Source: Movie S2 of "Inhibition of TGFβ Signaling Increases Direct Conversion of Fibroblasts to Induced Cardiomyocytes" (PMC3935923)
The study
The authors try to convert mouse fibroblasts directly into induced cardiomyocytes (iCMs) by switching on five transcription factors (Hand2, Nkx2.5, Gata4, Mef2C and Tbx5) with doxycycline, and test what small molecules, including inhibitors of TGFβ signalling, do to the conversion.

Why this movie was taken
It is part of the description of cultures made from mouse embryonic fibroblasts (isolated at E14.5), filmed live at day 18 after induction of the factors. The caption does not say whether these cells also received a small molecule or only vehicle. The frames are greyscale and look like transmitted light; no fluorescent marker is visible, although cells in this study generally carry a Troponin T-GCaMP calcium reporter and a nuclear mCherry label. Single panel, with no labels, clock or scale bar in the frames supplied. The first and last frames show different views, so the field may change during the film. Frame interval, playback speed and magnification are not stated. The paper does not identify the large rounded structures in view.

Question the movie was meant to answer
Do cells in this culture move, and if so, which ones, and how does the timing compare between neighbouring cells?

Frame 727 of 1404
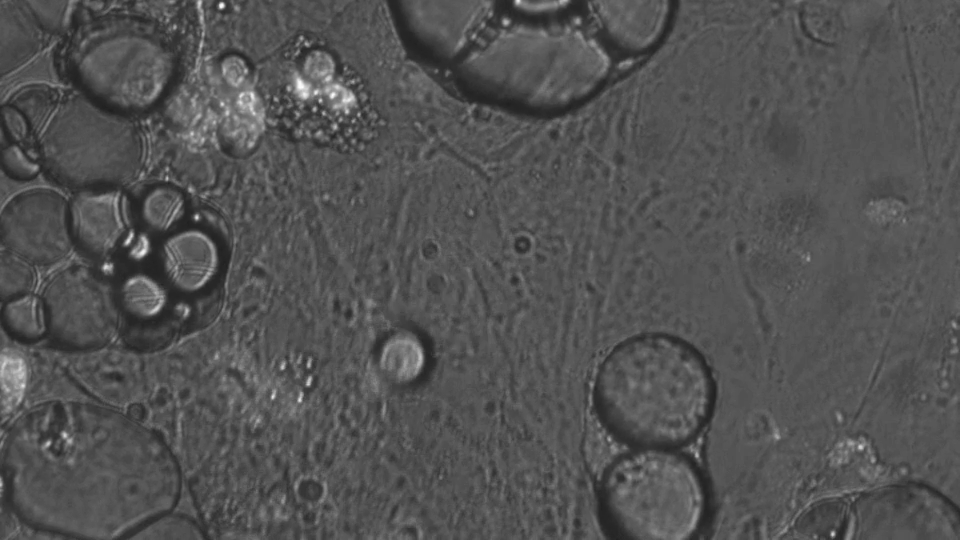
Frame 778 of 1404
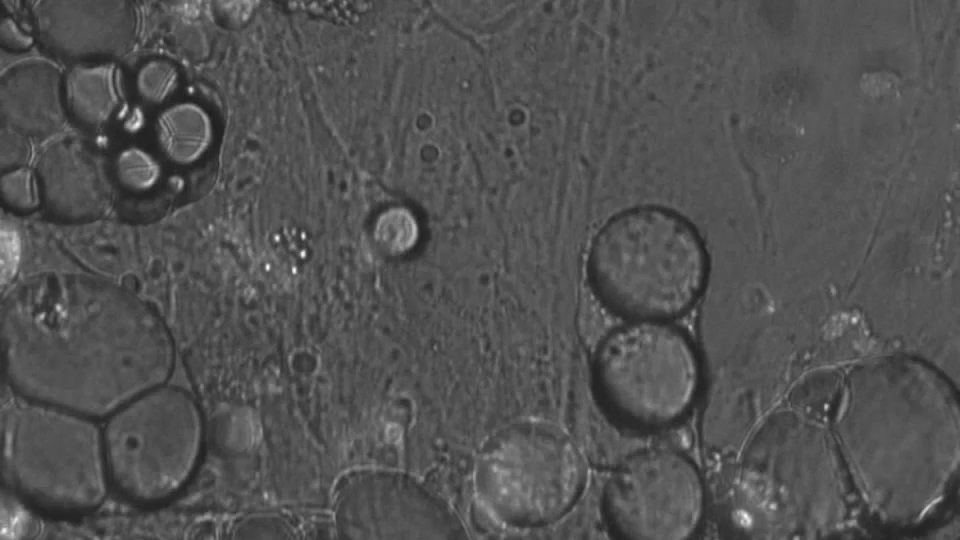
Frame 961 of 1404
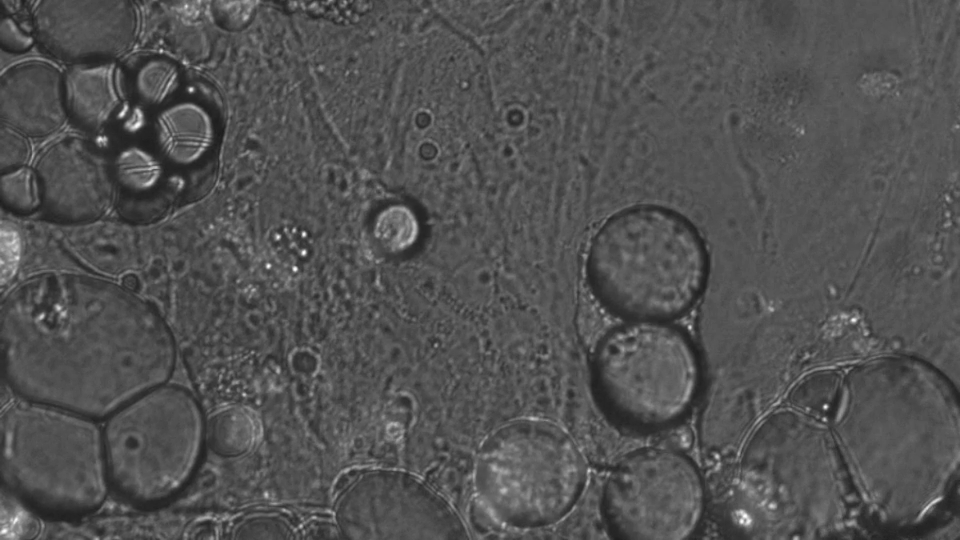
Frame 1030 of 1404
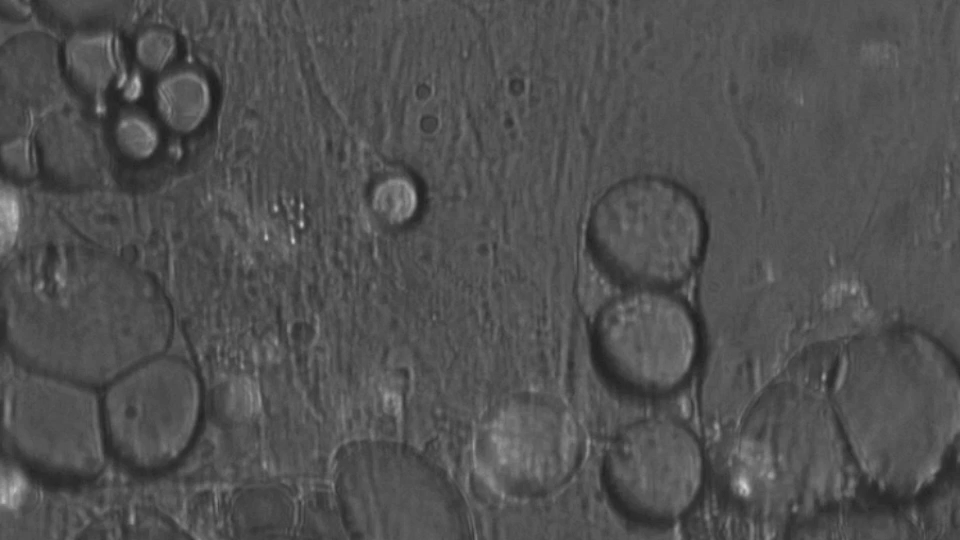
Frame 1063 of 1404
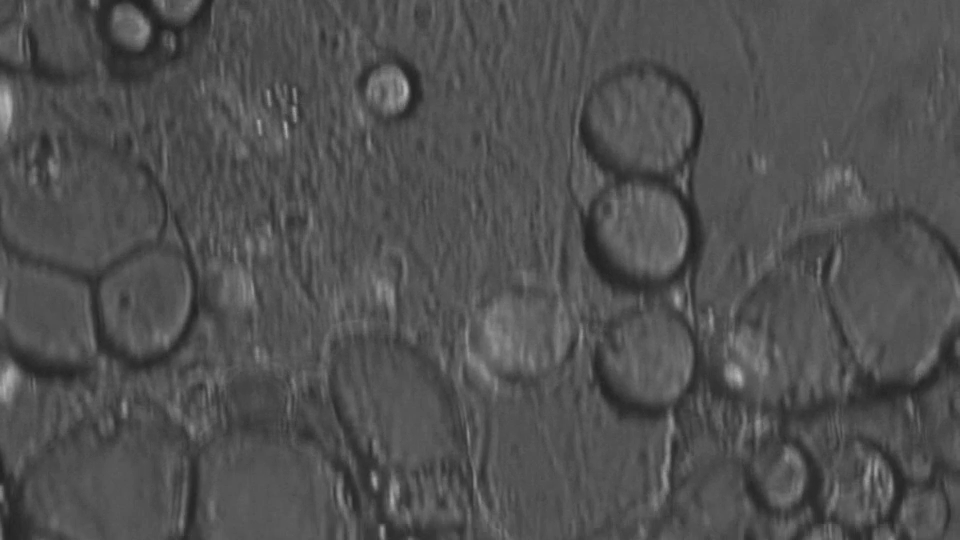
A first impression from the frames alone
The first group's next beat tends to come late after the second group has fired: possible one-way resetting of rhythm. Seen: the beat times in the notes, re-sorted, show a pattern the summary missed. First-group intervals that begin at or next to a second-group beat are mostly long: 673-700 (27), 700-733 (33), 829-856 (27), 856-895 (39), 946-979 (33), 1006-1039 (33), 1102-1150 (48), 1357-1390 (33). Intervals with no second-group beat at their start are mostly shorter: 622-649 (27), 649-673 (24), 733-757 (24), 757-784 (27), 784-805 (21), 805-829 (24), 895-922 (27), 922-946 (24), 979-1006 (27), 1078-1102 (24), 1273-1297 (24). Known: weak electrical input or stretch can delay a cardiac pacemaker without capturing it. Inference: the groups may interact by phase shift even though one-to-one coupling is ruled out. Cautions: the sorting was done after the fact, the picture changes only about every six frames, some beats (for example near 1039-1078) were read through streaking, and the first group may simply slow over time.

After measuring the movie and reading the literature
Late beats not reliably tied to neighbour's beat
Two neighbouring patches of reprogrammed heart-like cells contract with different timing, but re-tracking shows that the impression that one patch's next beat is delayed after the other fires is too small, and depends too much on how beats are timed, to count as resetting.

The film shows two neighbouring parts of a reprogrammed culture contracting: a broad spread patch carrying a small bright sphere, and the partitioned body at lower right. They are separate, since each sometimes moves without the other. The first reader thought the patch's next beat comes late when the body has just fired, and suggested resetting.

The tests that would settle this, calcium imaging with a gap-junction block or a cut, cannot be run here. My re-tracking was automatic but not blind, and covers one pair of groups in one movie.

The reader's patch beat times were good. The body's beats were incomplete: it contracts clearly at 757 and 1078 and probably at 733. The patch intervals starting there, 27, 22.5 and 24 frames, had been filed as having no neighbour beat, yet they are short. Three long intervals start with no body beat nearby.

With corrected beats, 7 of 11 intervals that start near a body contraction exceed 28 frames, against 5 of 12 others. The means are 31.0 and 28.1 (p=0.15; 0.18 after removing drift). Shuffled body times do as well in 15% of trials. The reader's nine-frame contrast has shrunk to about three, while the patch itself slows over the film (rho 0.52, p=0.01).

Some results go the other way. An unedited list timed from the sphere and chain gives 31.3 against 27.7 (p=0.04; 0.013 with a tighter window), and circular label shifts reach p<0.05 in several versions. Part of this hangs on whether one beat is placed at 1099 or 1109.5. Patch motion measured against still cells on the left favours 1099, with a smaller second step at 1111 when the body pulls the scene. The chain moves with the beats, so I trust that reference less, although I needed it in streaked frames. With realistic scatter a three-frame delay would be found only 25-38% of the time, but a nine-frame delay 97-100%. A large delay is therefore unlikely; a small one remains open.

The longest pause follows a body beat at early phase. Early delay is known in stem-cell cardiomyocyte spheroids (PMC12900431), but the other three early firings were followed by 30.3, 28.7 and 22.5 frames.

The body may also prefer to fire near a patch beat (p=0.02 to 0.06, post hoc). Losing and regaining synchrony through fibroblasts is known (PMC3123623). The paper says only that groups beat in unison, and none of Figures 1-5 plots rhythm. The other three movies offer no comparable pair. Resetting is unsupported; its cause is untested.

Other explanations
1. A real but small delay of G1 after G2 (about 15%). For: positive residual; p=0.04 in the unedited list (0.013 with the 6-frame window); circular shift p=0.045 even in the merged list at 10 frames; the longest pause follows a G2 beat at phase 0.20. Against: p=0.15 with better patch timing, changes with one beat and with the 733 beat; of 4 firings at early phase the following intervals are 49.5, 30.3, 28.7 and 22.5; interval against time since the last G2 beat rho -0.30, p=0.21. 
2. Mechanical pull or reference crosstalk delaying apparent G1 timing after G2 moves (about 15% as main source of the residual). For: G2 moves the whole scene at 1105-1111, and the significance appears when that beat is timed from the chain. Against: patch and sphere timing agree at most other beats. 
3. Separate question, partial subharmonic timing: G2 skips beats but fires near G1 (about 30% real). For: mean lag 4.3 vs 7.6 in shifted trains, p=0.023 on the 11 G2 beats before frame 1215; Rayleigh p 0.057, or 0.033 with 733. Against: post hoc, leads (-10.7) and lags (+10.0), open to crosstalk. 
4. Frozen pictures making the pause (under 5%): G2 keeps relaxing through it.

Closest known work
PMC3123623 (opened at passages) is nearest for the setting: cardiomyocytes joined through fibroblasts synchronise, lose and regain synchrony. Same: incomplete synchrony across fibroblasts. Differs: defined chains, electrical recording, primary cells. 
PMC12900431 (opened at passages) is nearest for the mechanism: phase response curves of hiPSC-cardiomyocyte spheroids; early stimuli have negligible effect or lengthen the cycle, later ones shorten it; used to model parasystole. Differs: controlled light stimuli and voltage dye. 
Abstracts only: PMC8178324, PMC5797104 and PMC9541716. 
Left as new: nothing established; at most, that a directly reprogrammed iCM pair might show the same interaction.

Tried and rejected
Sphere tracking after frame 1240 locked onto a wrong object; frames 1213-1290 (horizontal streaks) gave no usable beats. Left-reference templates for 970-1215 saturated (lower panel). In a check the sphere hardly moves horizontally against the left cells, and much of the sphere-minus-chain signal is chain motion, so that trace was demoted; whole-patch motion in a check replaced it where the stage was still. A G2 event near 1066 in streaked frames was not counted. A check splits the beats near 856, 946 (second step at 952) and 1150 into two steps; first steps were used. Frames 1-236: G1's upper arm and the lobed body beat at about 18-27 frames, a faster early rhythm, but G2 is out of view so this is no control. My first power figure assumed too little scatter and is replaced by a check.

